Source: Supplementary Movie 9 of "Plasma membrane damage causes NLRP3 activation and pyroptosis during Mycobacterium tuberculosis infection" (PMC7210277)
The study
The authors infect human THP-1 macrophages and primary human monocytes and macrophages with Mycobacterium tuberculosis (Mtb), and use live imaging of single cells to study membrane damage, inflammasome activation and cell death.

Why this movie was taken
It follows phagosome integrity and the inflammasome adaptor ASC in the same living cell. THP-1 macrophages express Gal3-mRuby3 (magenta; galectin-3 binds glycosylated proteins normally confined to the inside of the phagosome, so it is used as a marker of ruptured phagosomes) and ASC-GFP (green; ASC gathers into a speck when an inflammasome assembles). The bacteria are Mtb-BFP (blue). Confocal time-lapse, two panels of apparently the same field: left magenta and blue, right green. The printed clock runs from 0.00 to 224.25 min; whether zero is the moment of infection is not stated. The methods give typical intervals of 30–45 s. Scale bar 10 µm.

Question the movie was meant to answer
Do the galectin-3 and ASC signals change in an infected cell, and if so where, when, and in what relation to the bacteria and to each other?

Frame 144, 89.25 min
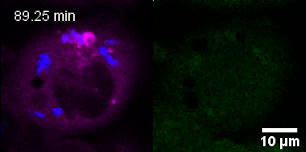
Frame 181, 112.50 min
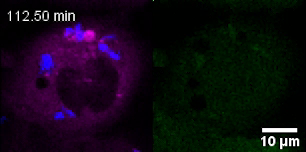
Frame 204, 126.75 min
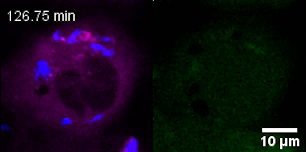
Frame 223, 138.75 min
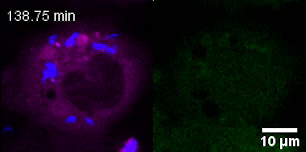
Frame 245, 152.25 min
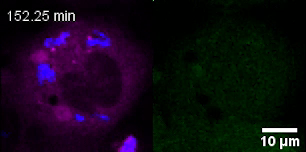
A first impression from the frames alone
Two vacuoles slowly fill with Gal3-mRuby3 to about twice the cytosolic level while still excluding ASC-GFP. Seen: both vacuoles exclude both proteins at first. From about 65 min Gal3 rises over more than an hour, passes the cytosolic level and stays high, while the ASC-GFP gap persists. The smooth, lumen-wide signal and slow kinetics differ from the one-step coating of bacteria. Established: acid quenches GFP more than many red proteins. Inference: these may be lysosomes that collect Gal3-laden membrane shed from the wreckage, making them a slow record of cleanup. A selective, glycan-trapping leak is an alternative. In the first case, late Gal3-positive vacuoles would be wrongly scored as ruptured.

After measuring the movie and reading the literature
Two vacuoles slowly fill with galectin-3
In one infected macrophage, two large vacuoles with no visible bacteria slowly filled with the damage marker galectin-3 after a bacterial compartment burst, while a second protein stayed out and a neighbouring vacuole stayed nearly empty; why they fill was not tested.

What is missing comes first: nothing in these files marks lysosomes, pH or membrane transfer in this cell, so the cause of the filling is untested, and the nearest available comparison is negative. The finding rests on two vacuoles in one cell.

Galectin-3 flags burst phagosomes by binding exposed sugars, usually within a frame. Here that happens at about 15 min around one bacterial clump. The first reader noticed something slower in two vacuoles with no visible bacteria.

That observation holds. Both begin as dark gaps in red and green. From about 60-65 min Gal3 rises, crossing cytosolic level at 87 min (upper) and 126 min (lower), and ends near 2.4 times cytosol, while ASC-GFP stays on average below a tenth of it. A third vacuole only reaches about 0.4, which argues against haze or scaling. A fourth, beside the clump, carries a bright Gal3 ring and could not be followed.

Bright wreckage shrinks from 395 pixels at 56 min to 7 at 156 min as the vacuoles fill. After the speck at frame 330, the upper vacuole loses its signal between frames 334 and 335 and the lower between 335 and 336, while bacterial Gal3 stays. This fits soluble cargo rather than bound coat; but the cell also changes shape then and the dark vacuole reaches cytosol level, so movement out of plane is not excluded.

The best reading, at about even odds, is cleanup: fragments delivered to endolysosomes. Several measurements speak against it. The lower vacuole keeps rising after the fragments are gone. The upper one shrinks from 4.8 to 2.8 µm, so part of its rise is concentration. LysoView vesicles in Movies 11-12 show no step in red after rupture. The one trusted vacuole of Movie 12 neither fills nor stains for acid. None of five other movies shows slow filling. The reader's acid-quenching argument adds little, since green labels a different protein. Selective leak, uptake of Gal3 from neighbours and routine turnover of a resistant tag all remain.

The paper's Fig. 4c shows the same two magenta vacuoles, unmarked, and scores only Mtb-associated Gal3; whether any vacuole was miscounted was not tested. The principle is known: Keima-galectin-3 reaches acidic compartments after lysosome damage, and Gal3 puncta fall as lysophagy proceeds. What is left as new is the time course of individual large vacuoles in an infected macrophage. LAMP1 or LysoTracker, with free mRuby3 as control, would decide it.

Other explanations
1. Selective leak with glycan trapping (about 15%). For: exceeds cytosol, ASC excluded, and the vacuole beside the clump does carry a Gal3 ring. Against: no rim seen in the two filled vacuoles, rise over an hour rather than one frame, complete loss at death while glycan-bound coat stays (if the loss is not movement).
2. Uptake of Gal3-mRuby3 released by neighbours (about 15%). For: vacuole size, soluble-looking fill, and red/blue material enters the lower right of the field from about 112 min. Against: filling begins earlier, at 60-65 min. Extracellular red was not measured against a control; not excluded.
3. Routine delivery of cytosolic protein with a degradation-resistant red tag, unrelated to damage (about 15%). For: LysoView vesicles are red-rich from frame 1 in Movies 11-12 without change after rupture (bleed-through not excluded). Against: flat to about 56 min, then a steady rise.
4. Focus, object out of plane, bleaching or display scaling (about 5%). Against: two vacuoles rise while a third in the plane does not and green gaps persist.

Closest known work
PMC8523161 (opened), nearest: Keima-LGALS3 in HeLa cells moves from damaged lysosomes to acidic compartments over 4-12 h after LLOMe, blocked by bafilomycin. Same: galectin-3 reporter ending in lysosomes as a cleanup record. Differs: sterile damage and puncta. Left as new: a time course of individual large bacteria-free vacuoles filling in an Mtb-infected macrophage, n=2 vacuoles, 1 cell.
PMC10558291 (opened): GFP-Gal3 puncta fall as lysophagic TMEM192-mKeima rises; no luminal Gal3 filling described in the passages read.
PMC7210277 (source, opened): LC3B at Gal3+ Mtb, about 20% acidified.
PMC7453023 (opened): galectin-9 in the lysosome lumen bound to Lamp2; different galectin, steady state.
Not opened, abstracts only: PMC8406326 (galectins at damaged Mtb phagosomes); PMC11939036 (damage-triggered LC3 lipidation does not target Mtb to lysosomes, which speaks for caution); PMC6294780 (subcellular events before pyroptotic rupture). PMC6997950 was unavailable.

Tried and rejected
Bleaching, haze and display scaling as the main cause: rejected by the middle vacuole and persistent green gaps. Hidden bacteria: no blue inside in this plane. Lumen green as pH readout: no change and uninformative, since GFP is on ASC. Top vacuole: tracking failed; bright ring seen, not quantified. Rise of Gal3 in LysoView vesicles after rupture: flat in Movie 12 (1.26-1.46), 1.9 to 2.3 in Movie 11 while cytosol dims, no step. Movie 12 vacuole tracking: 1 of 15 seeds trusted.

